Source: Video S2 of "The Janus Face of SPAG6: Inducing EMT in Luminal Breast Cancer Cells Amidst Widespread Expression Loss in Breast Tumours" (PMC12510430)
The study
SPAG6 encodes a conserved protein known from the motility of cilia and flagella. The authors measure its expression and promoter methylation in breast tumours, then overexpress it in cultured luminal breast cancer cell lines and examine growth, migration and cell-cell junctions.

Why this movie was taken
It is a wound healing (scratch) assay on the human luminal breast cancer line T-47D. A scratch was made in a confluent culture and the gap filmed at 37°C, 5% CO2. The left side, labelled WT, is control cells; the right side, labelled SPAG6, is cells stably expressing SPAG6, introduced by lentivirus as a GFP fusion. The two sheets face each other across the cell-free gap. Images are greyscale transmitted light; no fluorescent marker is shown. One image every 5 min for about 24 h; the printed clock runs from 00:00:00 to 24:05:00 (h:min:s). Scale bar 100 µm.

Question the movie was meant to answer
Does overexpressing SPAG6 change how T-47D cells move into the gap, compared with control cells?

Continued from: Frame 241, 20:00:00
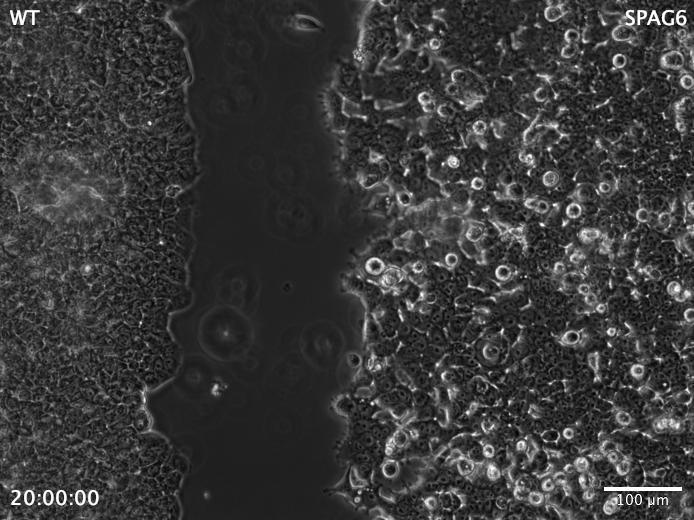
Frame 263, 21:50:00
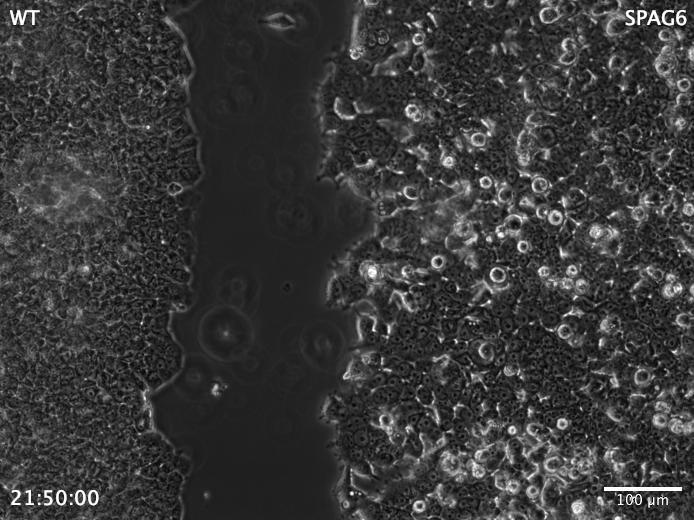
The escaped SPAG6 cell keeps migrating on its own, confirming the detachment noted at 20:00. Still spindle-shaped, it crawls another 35-40 µm toward control, swivelling on the way, while the margin behind it gains about 10 µm, leaving roughly 75 µm of apparently bare substrate. It can therefore generate traction without neighbours, but remains the only clear case.

The rest of the SPAG6 front still advances as a sheet, mostly 10-25 µm in 110 minutes, against 0-5 µm for control, leaving about 155-200 µm across leading stretches. Several rounded cells 100 µm or more behind it shift roughly 7-20 µm forward, consistent with followers being carried along. The second, higher bay stalls while both flanks advance, so it sharpens; the old recess remains nearly filled. Around the pointed lower cluster, followers spread forward and the process disappears into a straighter margin, so it did not break away.

The dark round body swings about 30 µm off the margin and returns, covering some 150 µm in 35 minutes; it is probably loose rather than crawling. Control remains unbroken.

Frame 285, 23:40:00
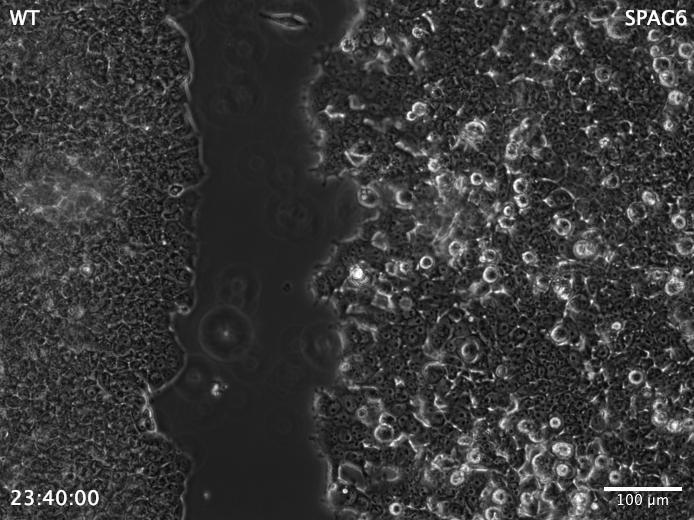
The SPAG6 sheet is still advancing as a connected front at the end of the day, gaining mostly 10-25 µm in 110 minutes against 0-6 µm for control. The gap is about 140-180 µm across the leading stretches, and the SPAG6 side accounts for most of the closure.

The bay is no longer stalled: flat, thin-rimmed margin spreads about 15-20 µm into it, matching the lobe below. Just under that lobe, a curved, bright-rimmed edge cell loses its rim from about 22:45 as a fringed margin replaces it, probably by spreading. Rounded cells within about 200 µm of the front shift 10-20 µm, but those near 400 µm only about 8 µm, as expected if pulling weakens with depth. Control cells move less than 1 µm per hour even beside their edge.

The escaped cell lengthens to about 65 µm without moving its leading tip, so solitary migration has paused.

Control stays cohesive. The sheets' different starting states and plating still limit attributing the faster advance to SPAG6 alone.

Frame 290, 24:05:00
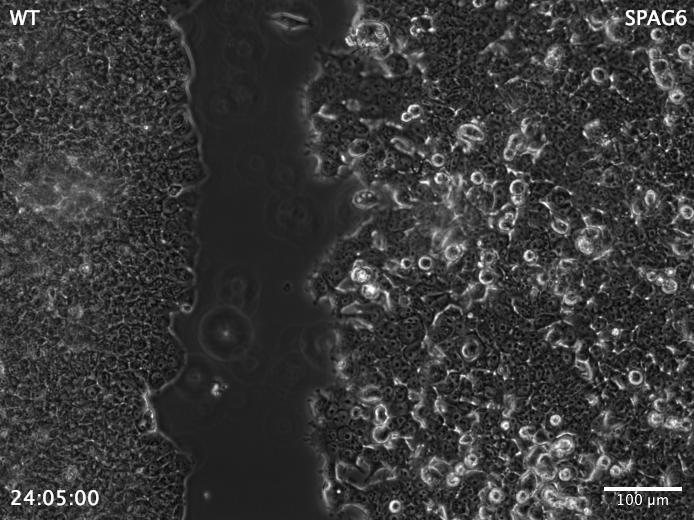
The SPAG6 sheet is still inching forward as the recording ends, mostly 0-10 µm in 25 minutes, while control barely changes. The gap, about 550 µm at the start, is now roughly 145-180 µm along most of its length, closed mainly by the SPAG6 side.

Below the bay, two bright, ringed, rounded cells that lie one over the other at 23:40 slide apart and sit side by side by 23:55. The same two bodies have overlapped and separated repeatedly over the previous hours, so this is not a division; they are probably loosely attached cells rolling on top of the sheet. The rounded cell in the bay flattens into an oval, probably spreading. At the upper front, a large granular, bright-rimmed body forms late; it may be rounding or blebbing.

The escaped cell pulls its leading tip back about 15 µm and shortens, so its solitary migration remains stalled.

Overall, these SPAG6 cells close the gap faster as a loosely ordered but mostly connected sheet, while control stays tightly cohesive. Weaker junctions are a plausible explanation, but transmitted light cannot show them, and starting density differed.

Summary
T-47D cells close a gap as an epithelial sheet: in other epithelia, edge cells pull with lamellipodia and integrin adhesions while cadherin junctions transmit force to followers. Both sheets started moving within the first hours, but differently. By 08:10 control cells had gained about 40 µm and SPAG6 cells roughly 100-190 µm, leaving a deep recess between lobes. Both then slowed, SPAG6 from nearly 20 to about 9-12 µm per hour and control to 1-3. Control ended with about 70 µm (40-85), its front scalloped but unbroken; SPAG6 cells ended with roughly 315 µm, narrowing the gap from about 550 to 145-180 µm along most of its length.

SPAG6 cells advanced through flat, fringed edge cells, probably lamellae. Movement also reached deep into their sheet: in the first four hours cells moved about 17 µm/h at the edge but 6 µm/h about 100 µm behind it, whereas in the last four hours the first 200 µm or more moved together at about 6 µm/h. Control movement faded within 60-90 µm. Lobes took turns leading, and breaks were refilled. The early recess filled by about 20:00, while a second bay, some 150 µm farther along the margin, formed late and persisted. One cell broke its tail between 19:30 and 19:40, migrated alone, then stalled from about 21:50.

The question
Partly answered. SPAG6 cells moved into the gap more than four times farther than control cells; nearly half of the final difference was present by 08:10, about two thirds by 12:15, and it kept growing to 24:05. They also moved differently, as a lobed, changing front with one convincing escape, against control's cohesive front. Much of the gain is translocation, although flattening and some division probably contribute. The movie cannot assign the cause to SPAG6: at 00:00 the sheets already differed in packing, rounding and margin shape, and there is one field, no visible GFP and no stated GFP-only control. In the paper's companion MCF7 movie (Video S1) the SPAG6 sheet advanced no faster than control (roughly 20 against 40 µm in 24 h), so the effect may depend on cell line or culture. Faster migration has a precedent: fibroblasts lacking SPAG6 migrate poorly, and extra SPAG6 raises acetylated tubulin (PMC4653743). No junction protein is shown, so weaker adhesion remains an inference.

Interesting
1. Rounded SPAG6 cells may be a reserve that spreads into the sheet. Several lost their bright rims and merged into the margin, and rounded cells within 90 µm of the front fell to about a third of their early density, though the front also left some behind. Others only rolled or were carried along. Moderately sure; mitosis and death are also possible. Membrane and nuclear labels, a death dye and z-stacks would separate these fates.

2. SPAG6 junctions may be weak but quickly remade. The break near 09:15 refilled by about 10:10, and the pocket beside the lower lobe by about 11:40, yet one cell escaped. Low to moderate confidence, since thin lamellae may have bridged the openings. Live E-cadherin and actin imaging, with laser cuts to measure recoil, would test this.

3. Control cells may be held back by edge tension or crowding. Their movement hardly spread beyond the first rows, and one bright-rimmed notch gained only about 40 µm in 24 h. Low confidence; damaged substrate could also pin it. Myosin imaging, mild myosin inhibition and density-matched barrier-removal assays would distinguish these.

